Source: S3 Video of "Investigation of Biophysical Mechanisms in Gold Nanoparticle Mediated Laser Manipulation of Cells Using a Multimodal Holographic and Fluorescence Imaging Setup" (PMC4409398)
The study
The authors attach 200 nm gold nanoparticles unspecifically to cultured canine cells (ZMTH3), irradiate them with weakly focused 850 ps, 532 nm laser pulses (spot about 80 µm), and measure cell volume, area, calcium and the actin cytoskeleton.

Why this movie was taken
It is the example recording for the actin part. The cells (ZMTH3-Act) stably express LifeAct-mTurquoise2, a live marker of filamentous actin (F-actin), shown in cyan. Widefield epifluorescence, 63x objective, 500 ms exposure, nonlinear camera gain. Four panels: top left, control (ctrl., unirradiated in the paper); top right, 10 ms irradiation at 15 mJ/cm²; bottom left, 10 ms at 41 mJ/cm²; bottom right, 40 ms at 41 mJ/cm². The first frame is labelled pre-laser treatment and the last 8 min; one frame per minute (the caption says within 10 min). Which cells in each field lay inside the laser spot is not marked. Scale bar 50 µm.

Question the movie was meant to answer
Does the F-actin distribution or cell shape change in the minutes after laser treatment, and does this depend on radiant exposure and irradiation time?

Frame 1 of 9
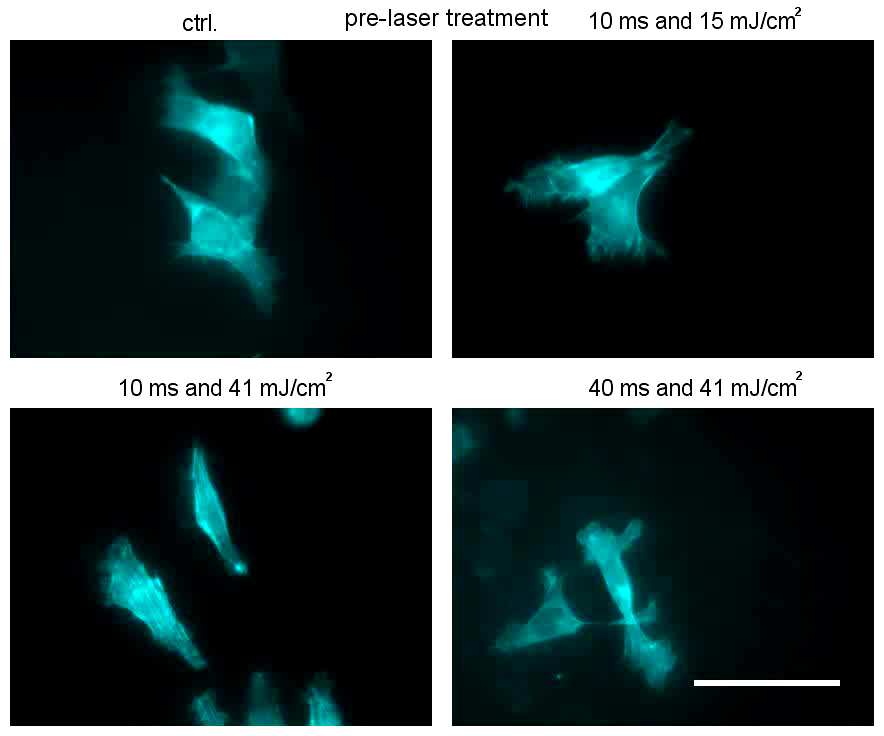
These adherent canine ZMTH3 cells hold their shape through F-actin, which LifeAct-mTurquoise2 reports. In adherent cells generally, actin polymerisation pushes out lamellipodia and filopodia, while myosin II pulls on stress fibres anchored at focal adhesions, and constant turnover keeps the two in balance. Laser pulses heat the membrane-bound gold particles and can briefly perforate the membrane. Ion and water flux, and above all calcium entry, could then activate contraction or filament severing, so the experiment asks whether the network reorganises and whether a larger dose does more.

Before the laser, the cells are attached, spread and under tension, but they start from different architectures. The two cells of the 10 ms, 41 mJ/cm² field are elongated, with parallel stress fibres along their long axis. The 15 mJ/cm² cells have a concave edge lined by an actin cable, typical of a contractile arc strung between adhesions, and spiky margins that may be filopodia or retraction fibres. In the 40 ms field, a narrow-waisted cell ends in broad, probably ruffling lobes, and a triangular neighbour extends a thin actin-containing strand to it. Control cells look spread with more diffuse signal, which may partly reflect thickness or focus. Each cell is therefore best compared with its own starting state, especially as nonlinear gain makes brightness an unreliable measure of F-actin amount.

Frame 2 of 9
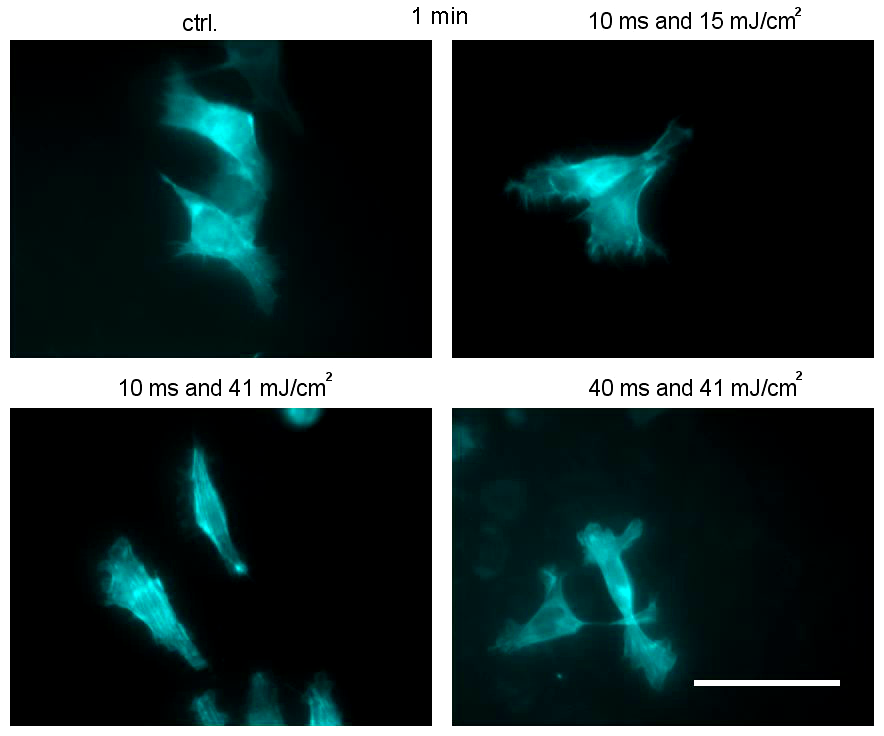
One minute after the laser exposure, a 10 or 40 ms train of pulses, the cells still carry their tension much as before, with no clear contraction, collapse or loss of F-actin at any dose. In the 10 ms, 41 mJ/cm² field, both elongated cells keep their parallel stress fibres and pointed ends. The concave cable of the 15 mJ/cm² cells and the thin strand between the 40 ms cells also persist, and the triangular 40 ms cell still has its full outer arm and a straight lower edge. The finer fibres and spikes now visible, including in the control, mostly reflect a less compressed image rather than new polymerisation, so the diffuse look I gave the control cells was partly an artefact.

Calcium entering through membrane pores can act within seconds: in the study's companion recordings Fluo-4 rises in the first second or two after irradiation at 27 mJ/cm². Massive severing or strong myosin-driven contraction could therefore already have shown. Either the signal was too weak or brief, these cells were missed by the beam, or remodelling is slower, since Rho signalling and actin turnover can take minutes. A response that reversed within the minute would also be missed.

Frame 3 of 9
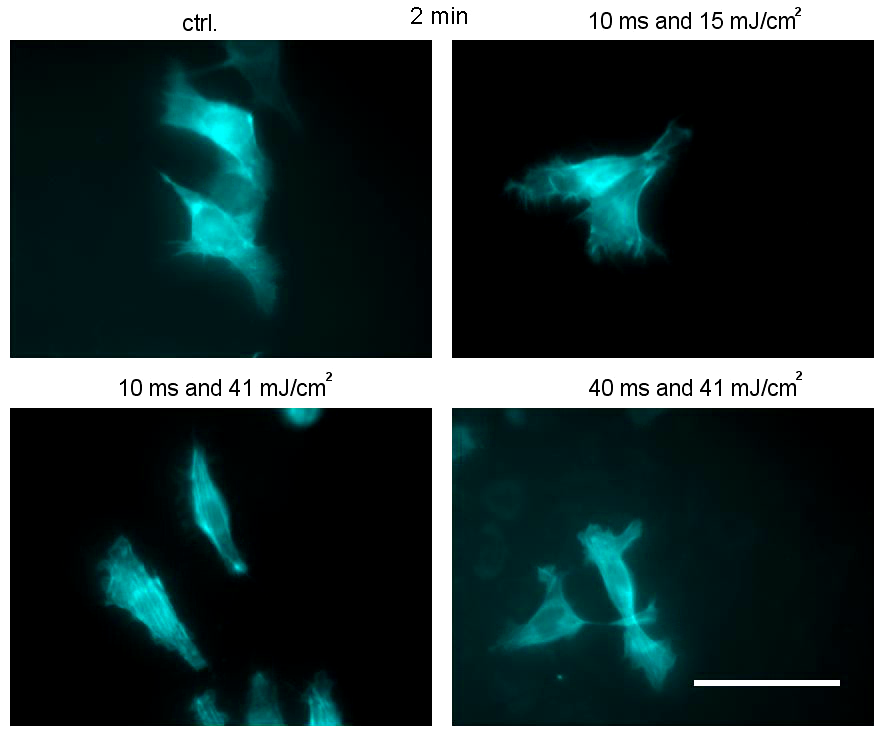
The cells exposed to 41 mJ/cm² begin to change shape between the first and second minutes, while the control and 15 mJ/cm² cells hold still. The slender 10 ms cell bulges sideways around a dim oval, probably its nucleus, and its middle becomes about 15% wider. The waisted 40 ms cell's body widens by a similar fraction. Body widths in the control and 15 mJ/cm² fields change by only about 1% or less, and the strand between the 40 ms cells stays as narrow and sharp as before, so a focus change is an unlikely explanation.

The triangular 40 ms cell also gives way at its edges. Its outer arm loses about a quarter of its LifeAct signal, and the straight lower edge that ran along an actin bundle starts to bow outward. A tensed edge stays straight or concave, so bowing suggests that the bundle is slackening or that the cell body is swelling or rounding up against it. Stress fibres in both elongated 10 ms cells remain, as does the concave cable of the 15 mJ/cm² cells, so any weakening is local. Calcium-triggered actin disassembly or slipping adhesions could both start this; the movie reports neither calcium nor adhesions. The timing also suggests a step slower than calcium entry itself.

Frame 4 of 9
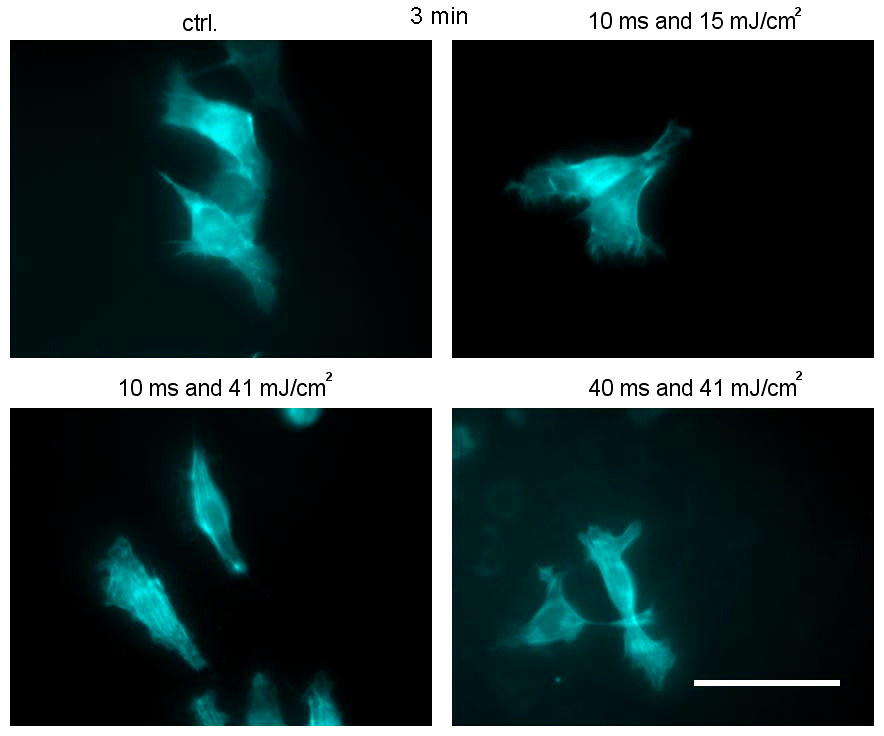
The triangular 40 ms cell pulls back its outer arm by three minutes. Less than half of the LifeAct signal the arm had at one minute is left, the denser part of the cell has receded by roughly 5 to 7 µm, and only thin, faint fibres mark where the arm lay. They resemble the retraction fibres left by cells that release part of their adhesion. The lower edge, straight and cable-lined at one minute, now bulges as a rounded lobe beside the attachment of the strand, so that edge has probably lost its tension.

The waisted cell is changing as well. Its upper lobe has lost about a fifth of its signal and narrows slightly, while the part of the lower lobe nearest the waist brightens. The strand between the two cells is still sharp and straight, so the cells have not simply gone out of focus. In the 10 ms, 41 mJ/cm² field, the slender cell keeps its widened middle, and both cells keep parallel stress fibres and their end positions. The concave cable of the 15 mJ/cm² cells persists and the matching upper lobe of the control is unchanged in signal. Peripheral F-actin is therefore failing in the highest-dose cells first. Disassembly, detachment or a myosin-driven pull could each produce this, and a still faint outline cannot separate them.

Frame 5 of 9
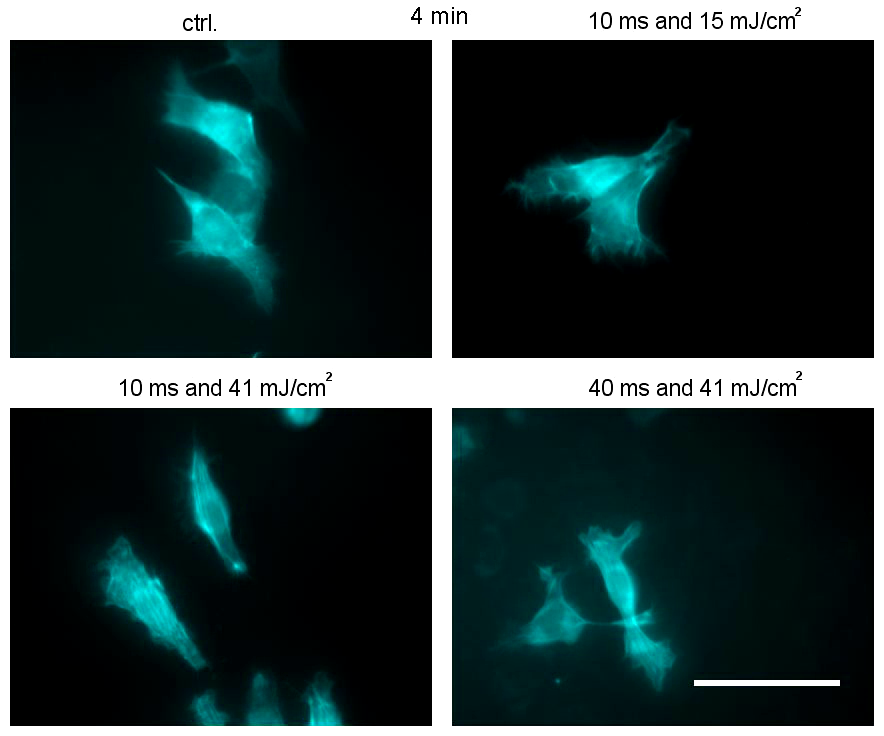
The 40 ms cells keep losing F-actin from their edges through the fourth minute, while the less-exposed cells mostly hold. The triangular cell's retracted arm has not grown back, its lower bulge is now well established, and the short side process at the waist of its neighbour is shrinking. The waisted cell's upper lobe has lost about a quarter of the signal it had at one minute, whereas its body is now brightening. Bleaching alone would dim both, so LifeAct signal is moving toward the cell body, or the body is thickening.

In the 10 ms, 41 mJ/cm² field, the slender cell still has stress fibres running alongside a dimmer oval, probably the nucleus, and its F-actin-rich spot stays at the same narrow end. Its wider middle has settled at about 20% above the starting width without the cell shortening. The broader neighbour keeps its ragged wide end and tapered tip. Ends that stay put suggest these adhesions still bear load. The concave cable of the 15 mJ/cm² cells and the thin strand in the 40 ms field also persist. In epithelial and other cultured cells, a calcium-driven loss of cortical actin usually reverses in under two minutes [PMC5140269]; here the 40 ms cells show no recovery, so the disturbance is probably longer lasting than such a reset.

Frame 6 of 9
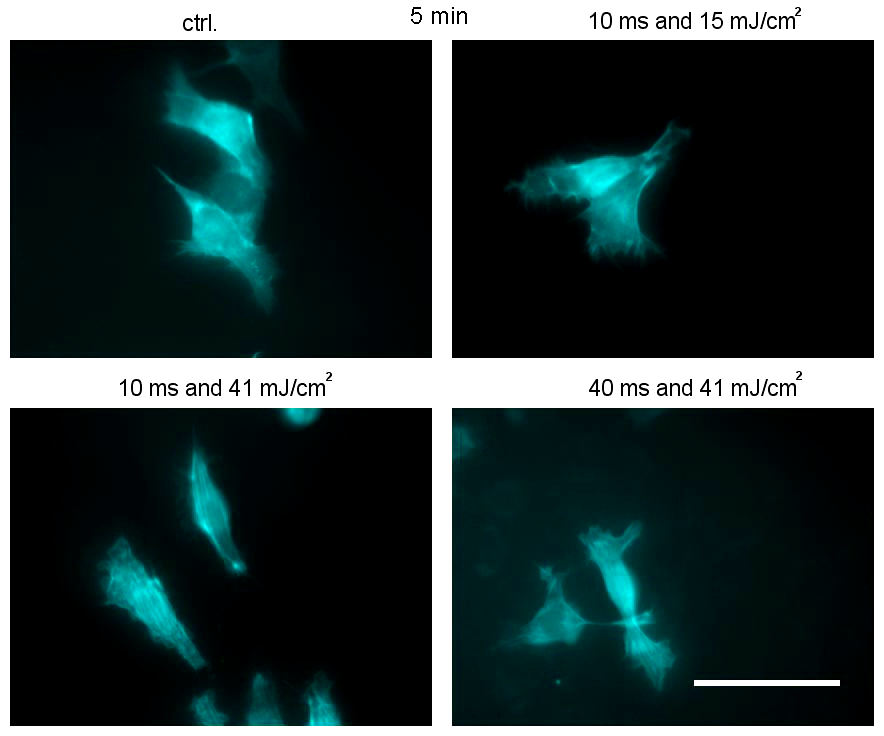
The waisted 40 ms cell loses the inner structure of its body by the fifth minute. The dim oval that marked its probable nucleus fills in, the fibres beside it become hard to see, and the body brightens, while the upper lobe keeps fading. The triangular neighbour still shows its own dim nucleus. Filaments at the edges are probably coming apart while the body rounds up: a taller body puts more labelled cytoplasm above and below the nucleus, and LifeAct also binds monomeric actin [PMC7717565], so it would stay visible after filaments disassemble. New filaments around the nucleus are the other possibility, though the body looks smooth rather than ringed or fibrous.

The 10 ms, 41 mJ/cm² cells change less. The slender cell keeps its fibres and F-actin-rich end, although its oval is losing contrast, and the broader neighbour neither shortens nor rounds up. The concave cable of the 15 mJ/cm² cells and the strand in the 40 ms field remain. In the control, the lower cell's trailing lobe looks speckled. These specks could be short-lived actin clusters, or just focus or compression, and show how much fine texture varies without the laser. No untreated cell body fills in or brightens, however.

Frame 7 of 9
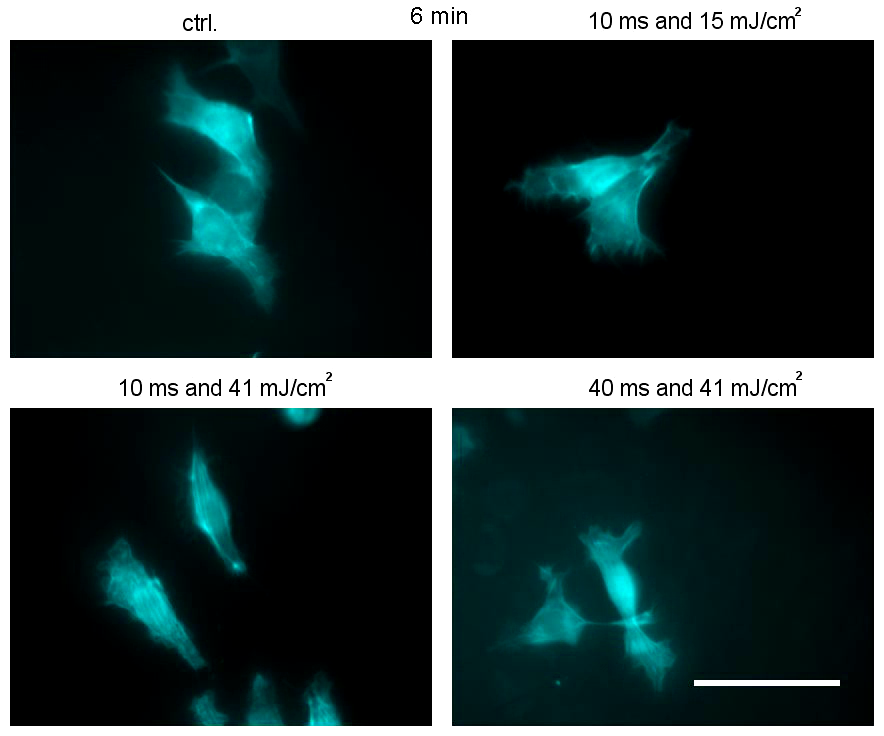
The waisted 40 ms cell now has a bright, smooth, bulging body between two fading lobes. Since the second minute, its body signal has risen by about a third, and at six minutes its visible fibre texture is about half of what it was then. Its upper lobe is down to a little over half its one-minute level, and the lower lobe has started to dim too. The strand beside it stays sharp and straight, so defocus does not explain the smoothing. F-actin has probably been lost from the lobes while the body thickened; widefield imaging sums signal through the height of the cell, so thickening alone could brighten it. The strand can still be straight because its ends have not moved together, and need not be under the same tension as before.

The dim nucleus of the triangular cell is beginning to blur, as its neighbour's did earlier. In the 10 ms, 41 mJ/cm² field, the broader cell's narrow and wide ends dim a little, but its central stress fibres are still visible. The 15 mJ/cm² cells keep their cable, and their left lobe is slightly dimmer and less fringed. Control cell bodies keep their texture, while a thin process that joined the upper control cell to a neighbour now appears interrupted, so small processes can also withdraw without irradiation. The finest specks in the control's trailing lobe have changed again, leaving a broader bright patch, so they do not track the laser.

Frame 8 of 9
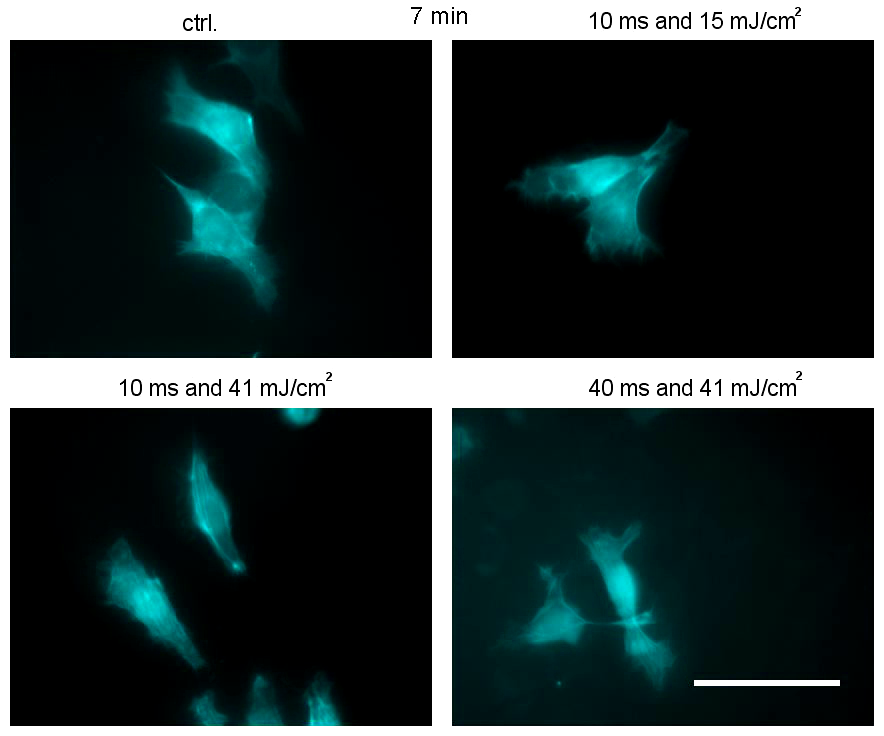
The change in the waisted 40 ms cell now spreads to its triangular neighbour, and a weaker form appears in the broader 10 ms, 41 mJ/cm² cell. The triangular cell's dark nucleus disappears into an even glow, and its remaining fibres fade from the body. The waisted cell's body stays smooth but is no longer brightening, and both of its lobes lose more signal. The strand between them is still sharp, so the loss of detail belongs to the cells and not mainly to focus.

In the broader 10 ms, 41 mJ/cm² cell, the central stress fibres give way to a smooth bright patch, while the wide and narrow ends each lose about a fifth of their signal in this minute. Control cells dim by about 5 to 8% over the same minute, so some of this is bleaching or a shift in illumination, but not all. The slender cell keeps its fibres along one flank, and the 15 mJ/cm² cells keep their cable and body texture with somewhat softer spikes. Loss from the edges with a smooth centre therefore follows the same pattern at 41 mJ/cm², earlier and further with 40 ms than with 10 ms.

Actin gathering around individual membrane pores, as seen around much larger laser wounds in HeLa cells within minutes [PMC6636100], is not resolved here; such patches could be too small to see.

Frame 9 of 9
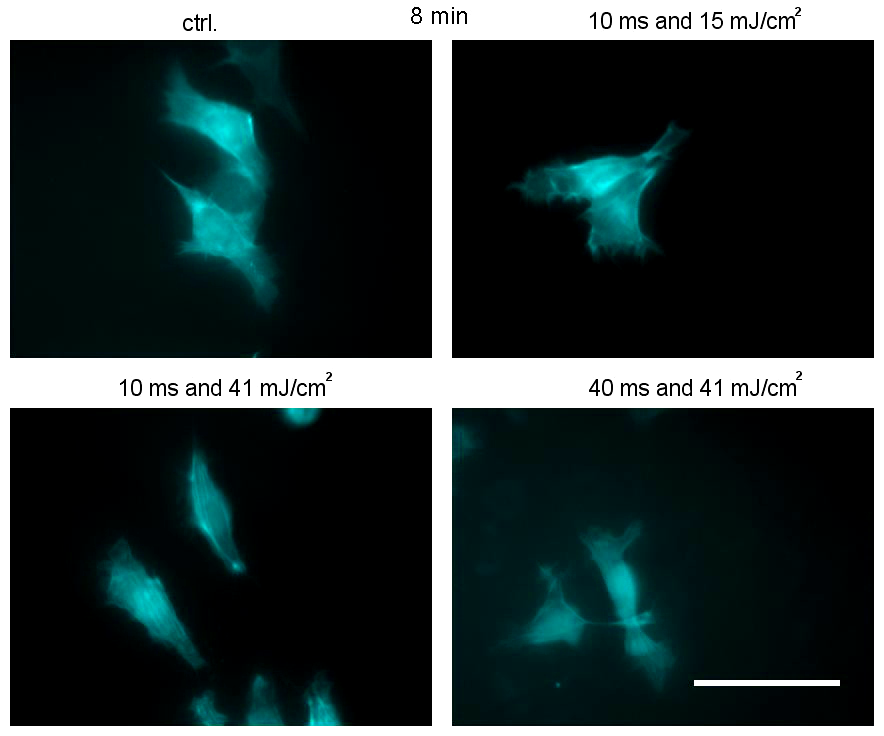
At eight minutes both 40 ms cells remain attached, but much of the F-actin pattern they started with is gone. The waisted cell's upper lobe keeps about a third of its one-minute LifeAct signal, its lower lobe about half, and the triangular cell's outer arm about a third. The smooth body of the waisted cell still has about 85%, similar to untreated cells, so bleaching cannot account for the loss at the edges. Neither 40 ms cell shows its former dim nucleus, and neither has begun to recover. The strand between them survives, still sharp.

The broader 10 ms, 41 mJ/cm² cell remains smooth in the middle, with its ends at about 60 to 67% of their one-minute level; the slender cell keeps flank fibres but has a blurred nucleus. The 15 mJ/cm² cells still have a crisp cable and spikes and their bodies look like the control's, although their left lobe has lost about 30% and some fringe. Damage that scales with exposure is the simplest reading: persistent calcium entry, poor membrane resealing or early cell death could all dissolve peripheral filaments and let the body round up. The movie does not report which. With only a few cells per dose, an unmarked laser spot and unknown particle load, the order could also reflect which cells were hit, and nonlinear gain makes these percentages approximate.

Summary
Adherent ZMTH3 cells hold their shape by balancing myosin-pulled F-actin bundles against adhesions. Perforation by heated gold particles could disturb this through calcium entry, water flux or filament severing.

Before the laser, the cells already differ: the 10 ms, 41 mJ/cm² cells have parallel stress fibres, the 15 mJ/cm² cells a concave actin cable, and the 40 ms cells a connecting strand. Nothing clear has changed at 1 min. By 2 min, the slender 10 ms, 41 mJ/cm² cell and the waisted 40 ms cell have widened by about 15%, while control and 15 mJ/cm² bodies keep their width. By 3 min the triangular 40 ms cell has withdrawn its outer arm by roughly 5 to 7 µm, leaving thin fibres, and its once straight lower edge bulges outward.

From 5 to 8 min the 40 ms cells lose the fibre pattern of their bodies. Their dim nuclei fill in, the waisted cell at 5 min and the triangular cell at 7 min, while the lobes fade. The broader 10 ms, 41 mJ/cm² cell shows a milder version from 7 min. No cell detaches, and the strand between the 40 ms cells stays sharp throughout, so focus is not the main cause.

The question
Yes in these cells: F-actin distribution and cell shape change within minutes, and the change is largest at the highest exposure. Between 1 and 8 min, LifeAct signal falls by about 65% in the waisted 40 ms cell's upper lobe and 70% in the triangular cell's arm. It falls by 33 to 40% at the ends of the broader 10 ms, 41 mJ/cm² cell, and by about 30% in the left lobe but only 8 to 11% in the bodies at 15 mJ/cm². Control cells lose about 10 to 15%, probably mostly bleaching. Fibre texture inside the waisted 40 ms cell's body falls to about a third, but stays nearly constant in the control bodies.

This supports dependence on radiant exposure and irradiation time without proving it. Each field holds few cells, the laser spot and particle load are unknown, nonlinear gain makes percentages approximate, and the left lobe at 15 mJ/cm² overlaps the weaker losses at 41 mJ/cm². Responses that reversed within a minute would be missed.

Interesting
First, the response is slow and does not reverse. In other cells a calcium-mediated actin reset moves actin from cortex to the perinuclear region within a minute, reverses in under two minutes and largely spares stress fibres [PMC5140269]. Here the 40 ms cells change over minutes and still worsen at 8 min, so a prolonged calcium rise, failed resealing or early death seems likelier. In the study's companion recordings, Fluo-4 rises within a second or two at 27 mJ/cm² and largely declines within tens of seconds, and phase volume drops within seconds in a cell given 40 ms at 41 mJ/cm². Calcium, propidium iodide and LifeAct imaged together, with and without external calcium, would separate these. Confidence in the timing is high, in the cause low.

Second, the bodies become bright, smooth and wider while the lobes fade. This could be filament disassembly plus rounding, since LifeAct also binds monomeric actin [PMC7717565], or new actin around the nucleus. Confocal stacks with a volume marker, and phalloidin staining at 8 min, would tell. Confidence in the redistribution is high for the 40 ms cells and moderate for the 10 ms, 41 mJ/cm² cell.

Third, untreated cells also lose fine processes: a thin process joining the control's upper cell to a neighbour is continuous to 5 min and appears interrupted from 6 min. Together with the fading fringe at 15 mJ/cm², it shows that small marginal changes alone do not indicate a laser effect. Faster imaging of many untreated and particle-free irradiated cells would set that baseline. Confidence is moderate.

